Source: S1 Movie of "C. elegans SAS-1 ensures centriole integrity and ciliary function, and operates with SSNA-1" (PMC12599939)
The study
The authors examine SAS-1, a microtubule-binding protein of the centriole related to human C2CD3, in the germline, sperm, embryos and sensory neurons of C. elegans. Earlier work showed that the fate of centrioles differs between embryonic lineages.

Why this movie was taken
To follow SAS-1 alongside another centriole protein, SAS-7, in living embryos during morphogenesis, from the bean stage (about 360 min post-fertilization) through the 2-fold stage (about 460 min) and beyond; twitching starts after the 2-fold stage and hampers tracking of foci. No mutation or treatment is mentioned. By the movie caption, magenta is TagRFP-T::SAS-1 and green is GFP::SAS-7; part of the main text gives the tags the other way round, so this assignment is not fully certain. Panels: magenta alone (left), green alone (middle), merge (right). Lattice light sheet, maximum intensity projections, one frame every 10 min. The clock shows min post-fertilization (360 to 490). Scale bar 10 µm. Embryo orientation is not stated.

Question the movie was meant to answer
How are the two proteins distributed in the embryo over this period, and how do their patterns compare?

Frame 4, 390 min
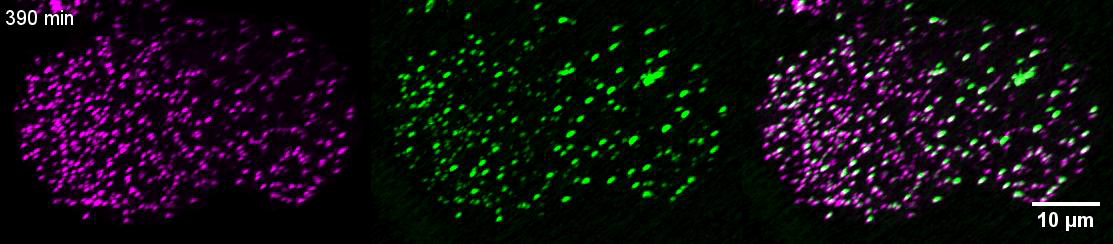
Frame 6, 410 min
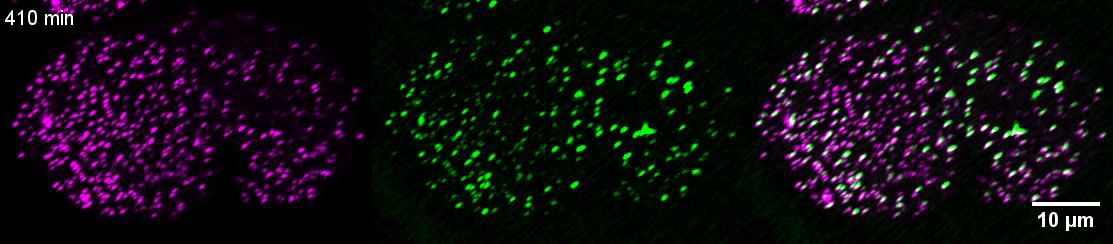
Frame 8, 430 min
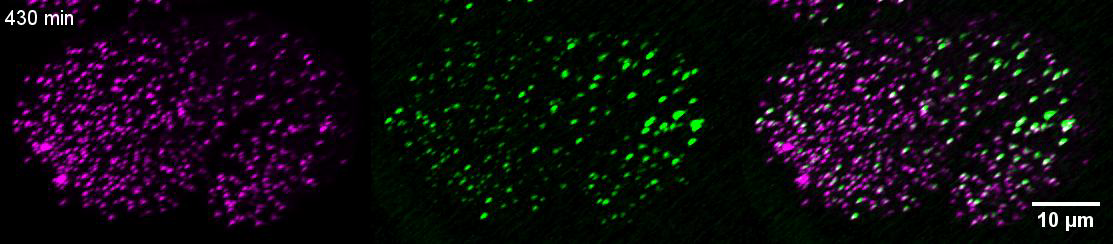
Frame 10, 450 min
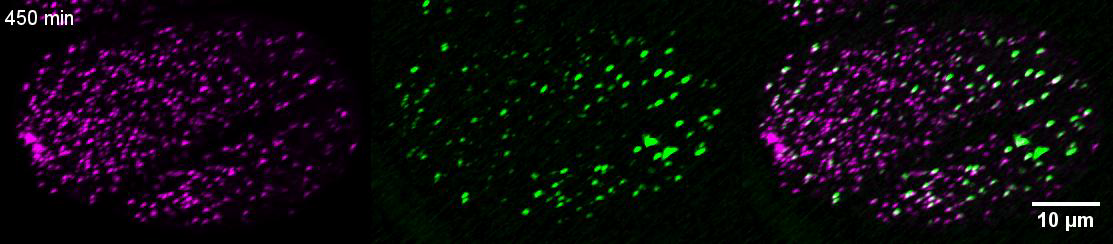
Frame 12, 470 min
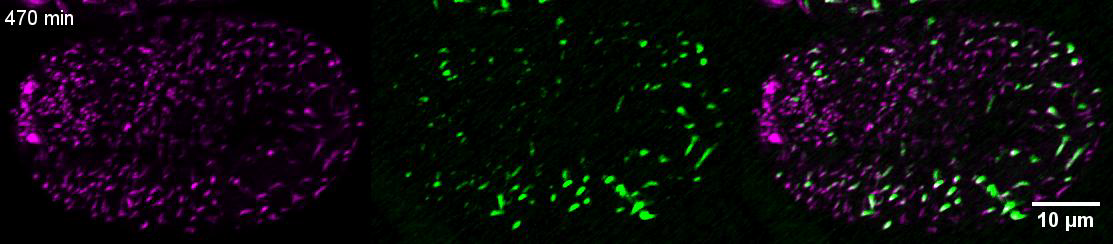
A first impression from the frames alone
Nose groups keep strong SAS-1 but have almost no detectable SAS-7. Seen: the clumps are among the brightest SAS-1 structures at 430-470 min, yet SAS-7 is barely detectable in them by 430, although a bright SAS-7 focus still overlapped the anterior clump at 410. Nearby anterior foci remain SAS-7-positive, so SAS-7 detection has not failed across the nose. Known: sensory neurons bring centrioles to dendrite tips to build cilia, and the C. elegans ciliary base is remodelled. Inference: ciliary bases may shed or never accumulate SAS-7 while keeping SAS-1, which would fit a C2CD3-like role for SAS-1 in ciliogenesis. If the tags are reversed, the conclusion inverts.

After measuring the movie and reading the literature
Worm nose clumps keep SAS-1, lose SAS-7
In one worm embryo, two clumps rich in the centriole protein SAS-1 gather at the nose while its partner SAS-7 becomes weak there, probably an early and uneven view of a difference the authors already report in hatched larvae.

What cannot be tested comes first. There is one embryo, two clumps, no neuronal or cilia marker, and no second movie. The clumps' identity and the cause of the change are therefore inferred.

Two SAS-1-rich groups move towards each other at the nose, from 109 px apart at 400 min to 14 px at 450 min, about 17 to 2 µm in projection. This is how amphid dendrite tips behave: they form a rosette and are carried to the nose. The groups grow from about twice to four times the SAS-1 of ordinary anterior discs.

SAS-7 does not keep pace, but the loss is uneven. At 410 min one group is normal (26 of 41 control discs lie below it). At 430 min only 3 of 40 and 0 of 40 controls lie below the two groups, and at 460 min 1 of 37. From 430 min on, 9 of 9 clump-times are below the control median and 5 of 9 are in the lowest tenth. Against this, one side at 440-450 min is ordinary (19 of 41, 15 of 35), and a smaller disc leaves 3 of 9 in the lowest tenth and puts 2 of 9 just above the median. The few separate foci counted inside clumps do not show a clean loss, and raw SAS-7 does not separate the clumps. My earlier statement that every control was exceeded used overlapping discs and is withdrawn.

SAS-7 per SAS-1 also more than halves across the head from 410 to 460 min while the posterior holds. This argues against bleaching, and means part of the clump loss is general.

Reversed tags would not invert the result: the figure and caption keep SAS-1 magenta and SAS-7 green. L1 larvae expressing TagRFP-T::SAS-1 and GFP::SAS-7, the opposite of what the text gives for this movie, show the same SAS-1-only nose foci.

The source paper thus already reports the end point, and places SAS-1 in the transition zone. Figs 6E and S7 show the same anterior groups with SSNA-1. It also notes SAS-7-poor anterior foci at 2-fold, with a caution about weak signal. The passages I read do not time the split in the embryo, although Fig 3A shows an unmarked clump.

Loss of SAS-7 fits the published loss of SAS-6, then SAS-4, from amphid bases over these stages. What remains new is only timing: SAS-1 may be set apart before MKSR-2, NPHP-4 and CCEP-290, first seen at 2-fold. SAS-1 with MKSR-2 and an amphid marker, filmed from 400 to 480 min in several embryos, would decide it.

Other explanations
1. General head SAS-7 loss, with clumps standing out only because SAS-1 is crowded there. For: head SAS-7 falls strongly; raw SAS-7 does not separate the clumps; clump B at 440-450 is ordinary (19/41, 15/35; above median at radius 6). Against: both clumps low at 430 (3/40, 0/40), and about 0 at 460 (1/37). About 25% as sole cause; it surely contributes.
2. Weak or bleached fluorophore (authors' caveat). Against: posterior SAS-7 holds and L1 larvae with GFP::SAS-7 show the same SAS-1-only foci. About 5%.
3. Edge or depth. Against: edge-matched discs keep SAS-7 at 400-460; the 470 edge match failed. About 5%.
4. Colour swap. Against: figure labels; both reciprocal strains listed. About 2%.
5. Not ciliary (epidermal, pharyngeal, autofluorescent). Against: convergence and the L1 pattern, but no marker. About 15%.
Rivals overlap, so they need not sum to one. Streaks from 460 min on suggest movement and weaken late frames.

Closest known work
NEAREST: PMC12599939 (source, opened): same two proteins, same SAS-1-positive, SAS-7-negative nose foci, in L1. Left as new: when this begins in the embryo, seen in one embryo.
PMC5461022 (Serwas 2017, opened): SAS-6 then SAS-4 lost from amphid bases from comma to 2-fold, HYLS-1 kept; MKSR-2, NPHP-4, CCEP-290 first recruited at 2-fold. SAS-1 and SAS-7 not in the passages read.
PMC5392363 (Nechipurenko 2017, opened): central tube degenerating by 1.5-fold, outer wall persists (EM).
PMC6400498 (opened): amphid rosette vertex carried to the nose; no centriole marker in the passages read.
PMC12141670 (opened): SSNA-1 just distal to SPD-5 at L1/L2 amphid cilia.
PMC8190072 (opened): review; most centriolar proteins lost except HYLS-1, PCM kept.
PMC12707624 (abstract only): human C2CD3 as a distal luminal ring.

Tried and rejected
Brightest-peak picking before 400 min does not give stable clumps. Raw SAS-7 without normalization does not separate the clumps. Foci per clump are too few (2-3) for a useful positive fraction; where counted, SAS-7-positive clump foci were 0 of 2 at 430, 1 of 2 at 440, 2 of 3 at 450, 0 of 2 at 460, 1 of 2 at 470, so this count does not support a clean loss. Edge-matched controls failed at 470. Overlapping-disc percentiles overstated certainty and are replaced by non-overlapping counts at three radii. Inversion by tag swap rejected from figure labels.

